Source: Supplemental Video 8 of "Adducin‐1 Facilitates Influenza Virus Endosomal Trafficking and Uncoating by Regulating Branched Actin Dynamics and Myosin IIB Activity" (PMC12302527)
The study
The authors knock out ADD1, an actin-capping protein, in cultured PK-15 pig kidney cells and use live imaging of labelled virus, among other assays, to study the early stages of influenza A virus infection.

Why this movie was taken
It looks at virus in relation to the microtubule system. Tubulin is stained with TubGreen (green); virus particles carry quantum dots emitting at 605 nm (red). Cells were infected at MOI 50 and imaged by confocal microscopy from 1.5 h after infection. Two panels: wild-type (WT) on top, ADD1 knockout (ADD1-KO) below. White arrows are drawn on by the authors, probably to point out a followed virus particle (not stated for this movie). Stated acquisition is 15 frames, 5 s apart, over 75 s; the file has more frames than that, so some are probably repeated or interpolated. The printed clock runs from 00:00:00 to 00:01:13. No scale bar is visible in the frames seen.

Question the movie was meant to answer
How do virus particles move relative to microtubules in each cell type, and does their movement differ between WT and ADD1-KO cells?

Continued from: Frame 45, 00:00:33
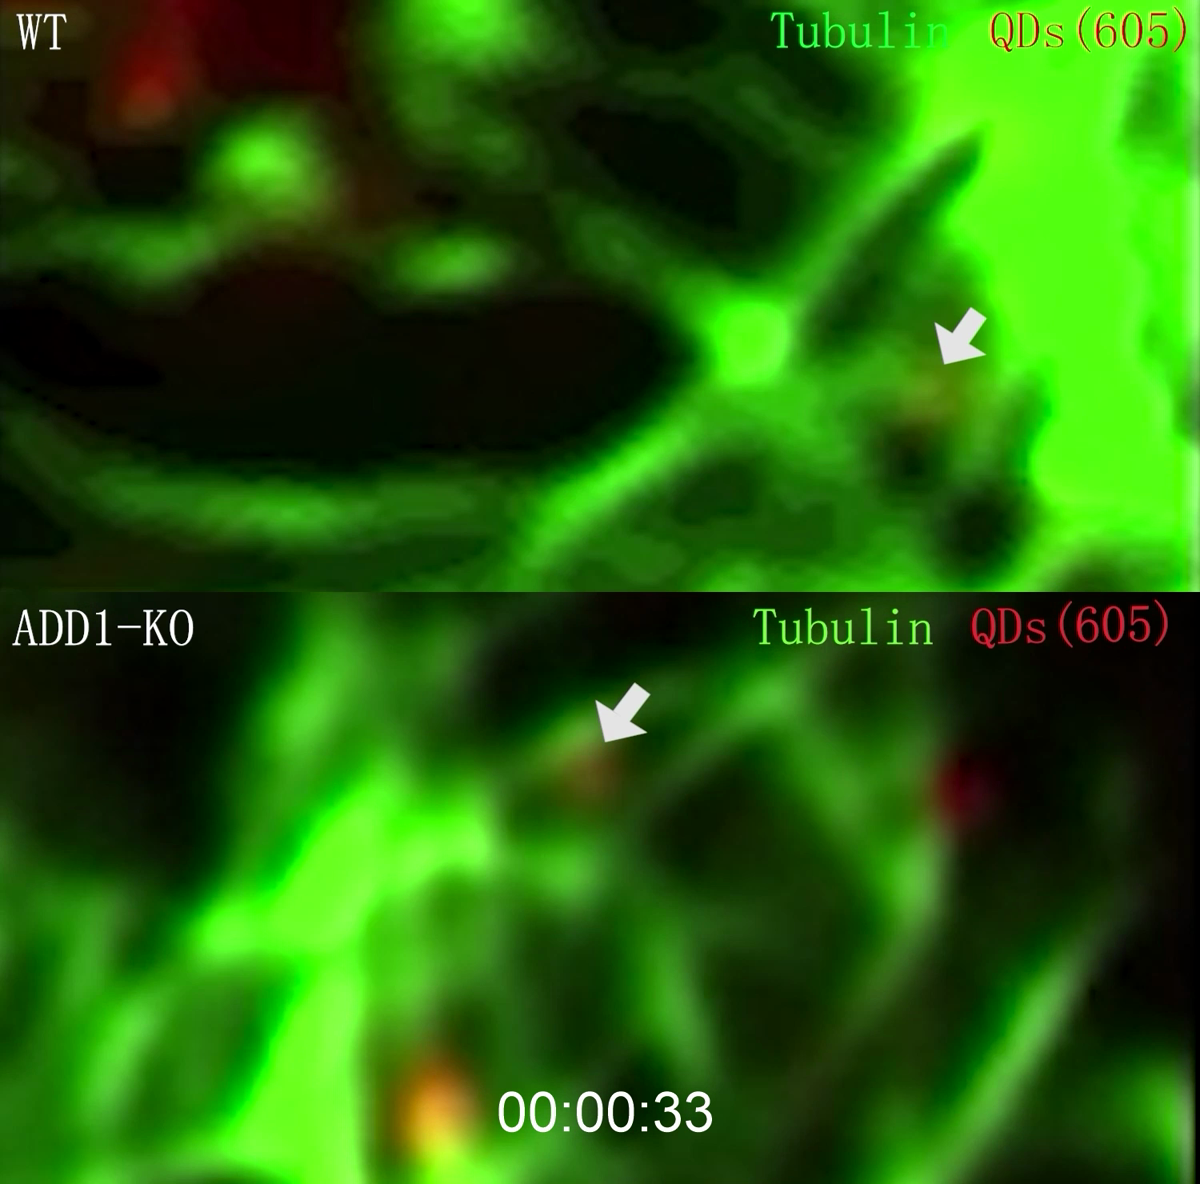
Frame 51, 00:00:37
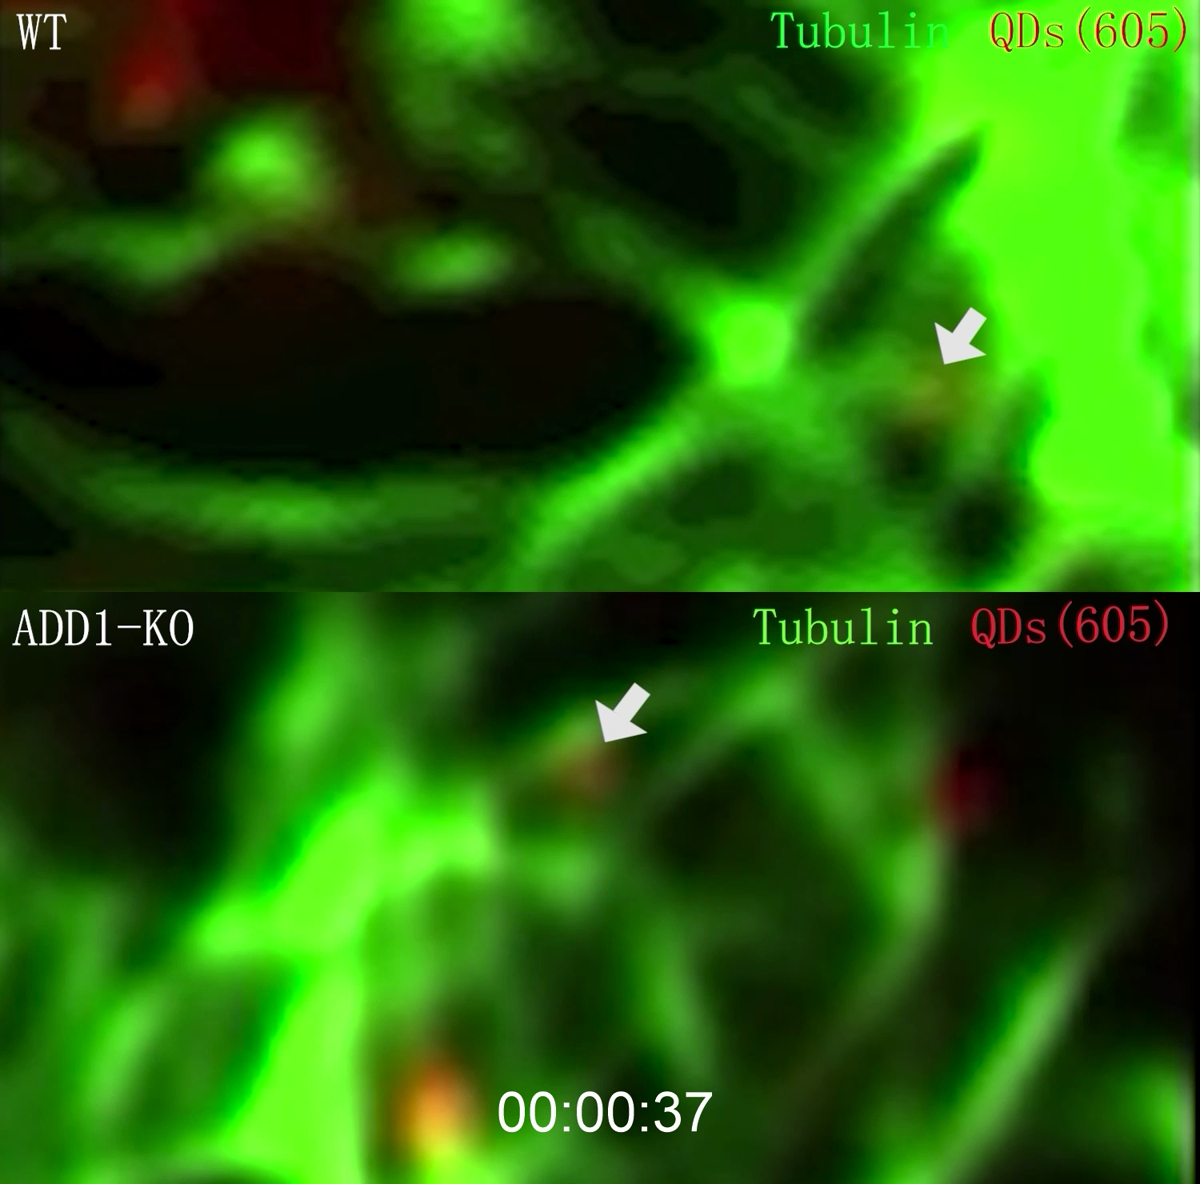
The virus does not visibly move in either cell over these four seconds. The WT particle stays in the diffuse tubulin just short of the dense region, and the ADD1-KO particle stays beside the strand leading to its bundle. The microtubules also keep the same layout in both cells, although they remodelled at most earlier true time points, so this is almost certainly the 33 s image repeated.

The WT virus's apparent pause therefore still rests on a single interval and has not lengthened. Loss of its track, tethering and a small shift out of focus all remain possible. In the ADD1-KO cell, the virus's stillness does not show that it has docked on the new strand, nor that losing ADD1 has stalled it. The next true time point will show whether either particle goes on toward the dense tubulin.

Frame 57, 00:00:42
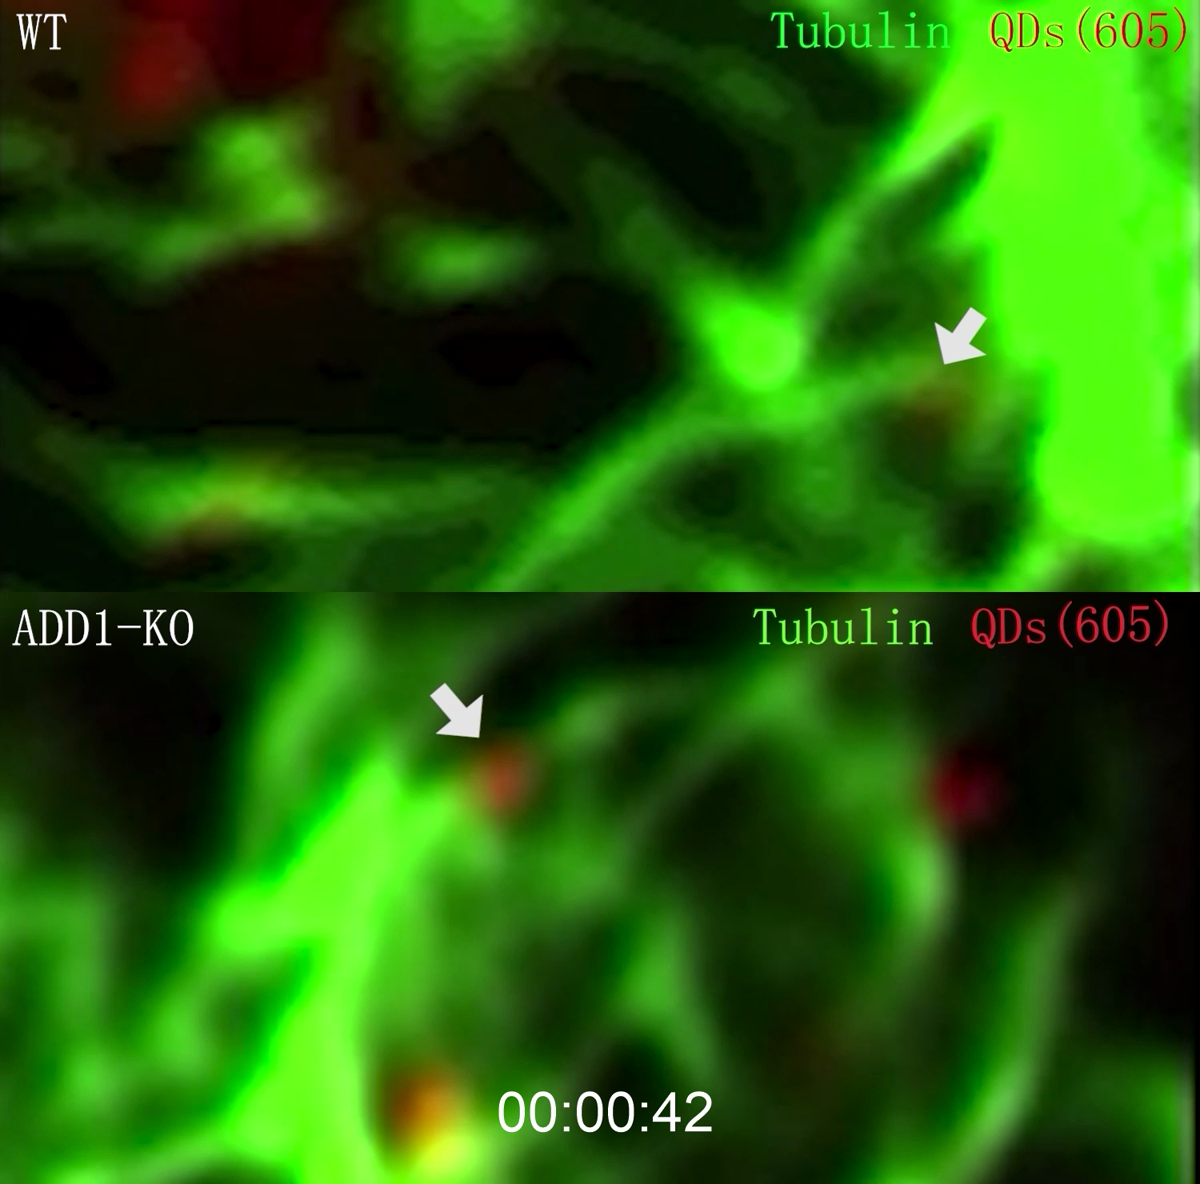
In the ADD1-KO cell, the virus has probably completed a run to the dense bundle. In a single step at 38 s, its largest so far, it crosses the remaining gap and now abuts the bundle's upper edge, brighter than before. The other two particles barely move, so drift is unlikely, and the strand it lay along pointed to this spot, which favours motor transport. The bundle's own edge reshaped at the same time, however, so passive handover remains possible. Inward movement to dense tubulin therefore does not strictly require ADD1.

In the WT cell, the virus stays just short of the dense region for a second true interval, so its confinement looks more real. The thin strand from the junction is sharp again and ends beside it, so the track was probably out of focus or displaced earlier rather than lost. A separate virus signal appears on the lower bundle, probably entering focus. Nothing moves after 38 s, which again reflects a repeated image.

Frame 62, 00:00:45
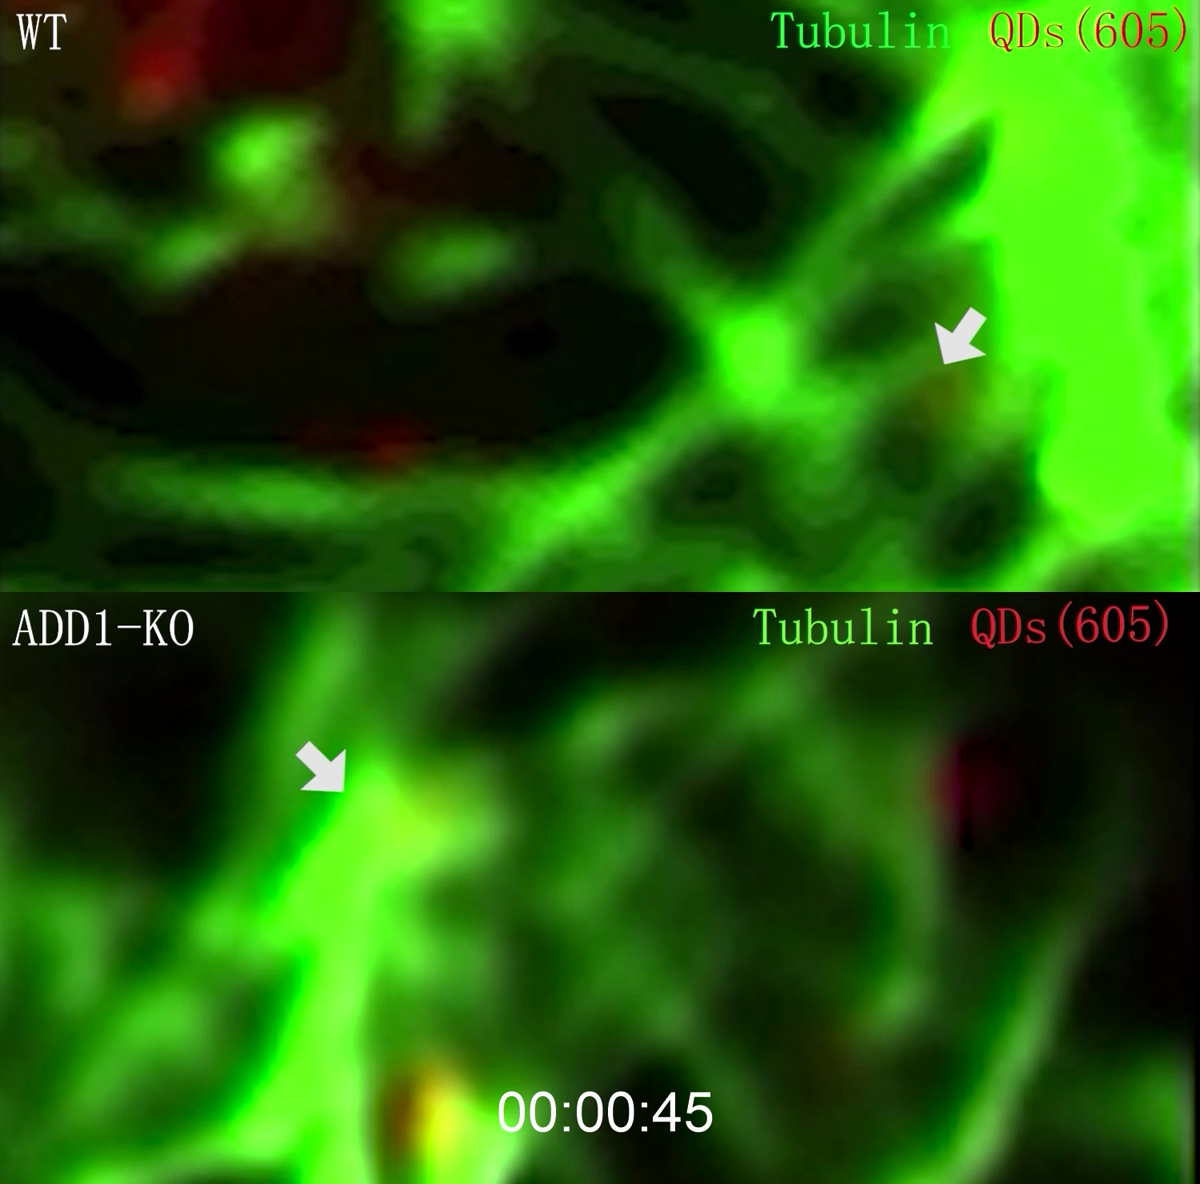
In the ADD1-KO cell, the virus has probably moved onto the dense bundle. Its distinct spot at the bundle's edge is gone, and mixed virus and tubulin signal now lies on the bundle's shoulder, slightly farther inward. Because the bundle's end broadened in the same step, a motor may have carried the virus in, or tubulin may have spread over it. The authors' arrow points to the bundle tip, where no separate virus spot is resolved. The loss of a distinct spot therefore reflects overlap with bright tubulin, not evidence of fusion or uncoating.

In the WT cell, the followed virus remains faint and confined just short of the dense region for a third true interval. The virus on the lower bundle may instead have run along it toward the junction: its former spot is empty and an elongated signal now lies farther along the bundle's upper edge. A motor run would fit, but two particles changing focus would too. After this single step, both cells show only the repeated image.

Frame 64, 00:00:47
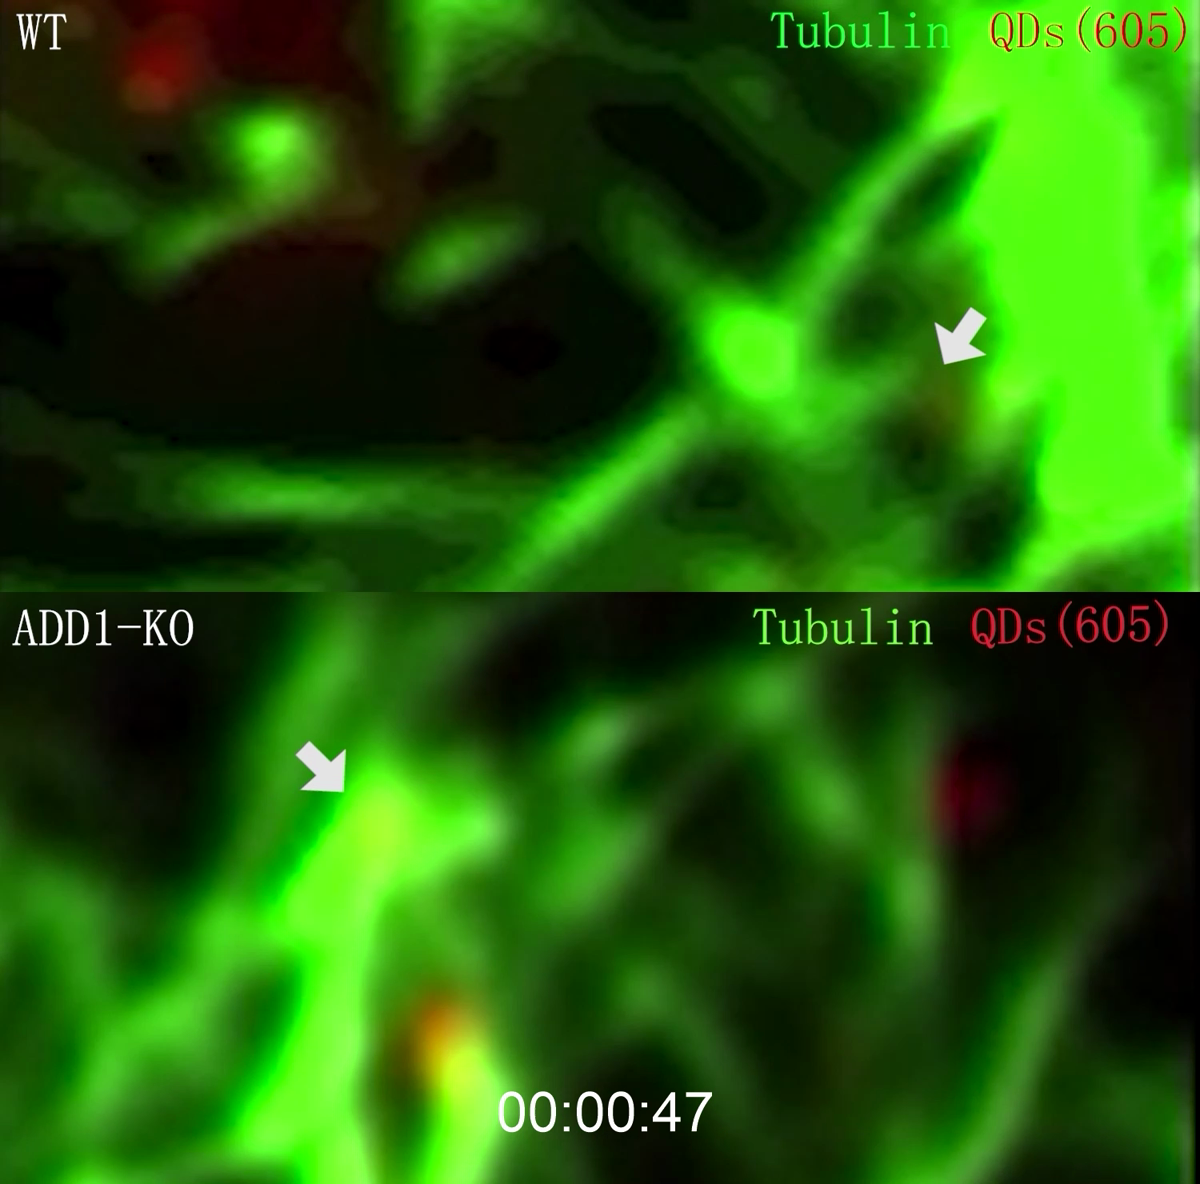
In the ADD1-KO cell, the followed virus has probably moved from the dense bundle's shoulder into its body at this new time point. The mixed virus and tubulin signal now lies deeper in the bundle, closer to the authors' arrow, while the shoulder remains as tubulin with little virus signal. This separation weakens the idea that tubulin merely spread over a stationary virus and favours movement onto or along microtubules, though overlap cannot prove motor attachment.

Its neighbour beside the bundle reverses direction. After creeping away from the bundle's tip, it moves about one spot width back toward it and now sits at the end of the strand it touches. In other cells, virus cargo carried by both dynein and kinesin-1 can travel both ways along one microtubule (PMC7872075), which would fit; but the strand reshapes too, so pushing by the microtubule would also fit. The third particle barely moves, arguing against drift.

In the WT cell, the followed virus stays faint just short of the dense region, extending its apparent confinement. The virus signal on the lower bundle vanishes as part of that bundle fades, so the run suggested earlier is now less secure than a focus change.

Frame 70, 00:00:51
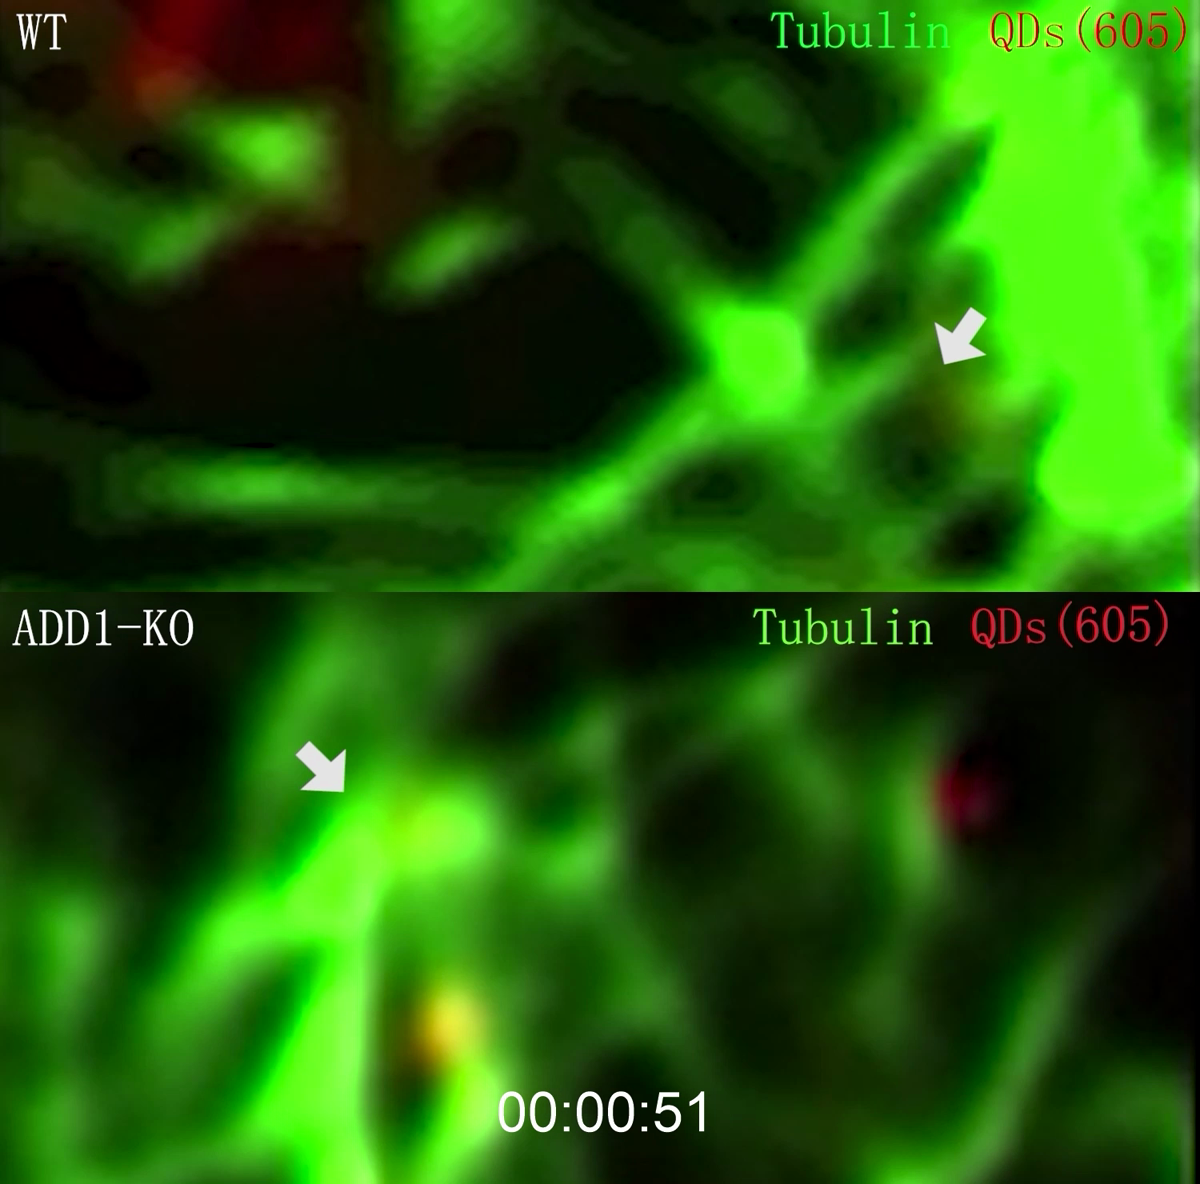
In the ADD1-KO cell, the virus's inward movement reverses slightly at this new time point. The mixed virus and tubulin signal shifts from the bundle's body back toward its shoulder, where the tubulin now forms a more distinct lobe. Stable delivery into the bundle, as the last note suggested, is therefore less secure. The virus may be moving back and forth under opposing motors, or be tethered to tubulin that is itself reshaping. The neighbouring virus edges only a little farther toward the bundle's tip while the strand below it thins and pulls away, so this microtubule does not carry it along; the virus now overlaps a small tubulin signal. The third particle holds its place.

In the WT cell, the followed virus signal spreads and weakens slightly, still just short of the dense region. The strand from the junction sharpens again, ending beside it, so a track probably persists without producing a clear run. Both followed viruses now look locally confined, with no clear ADD1-dependent difference in this interval.

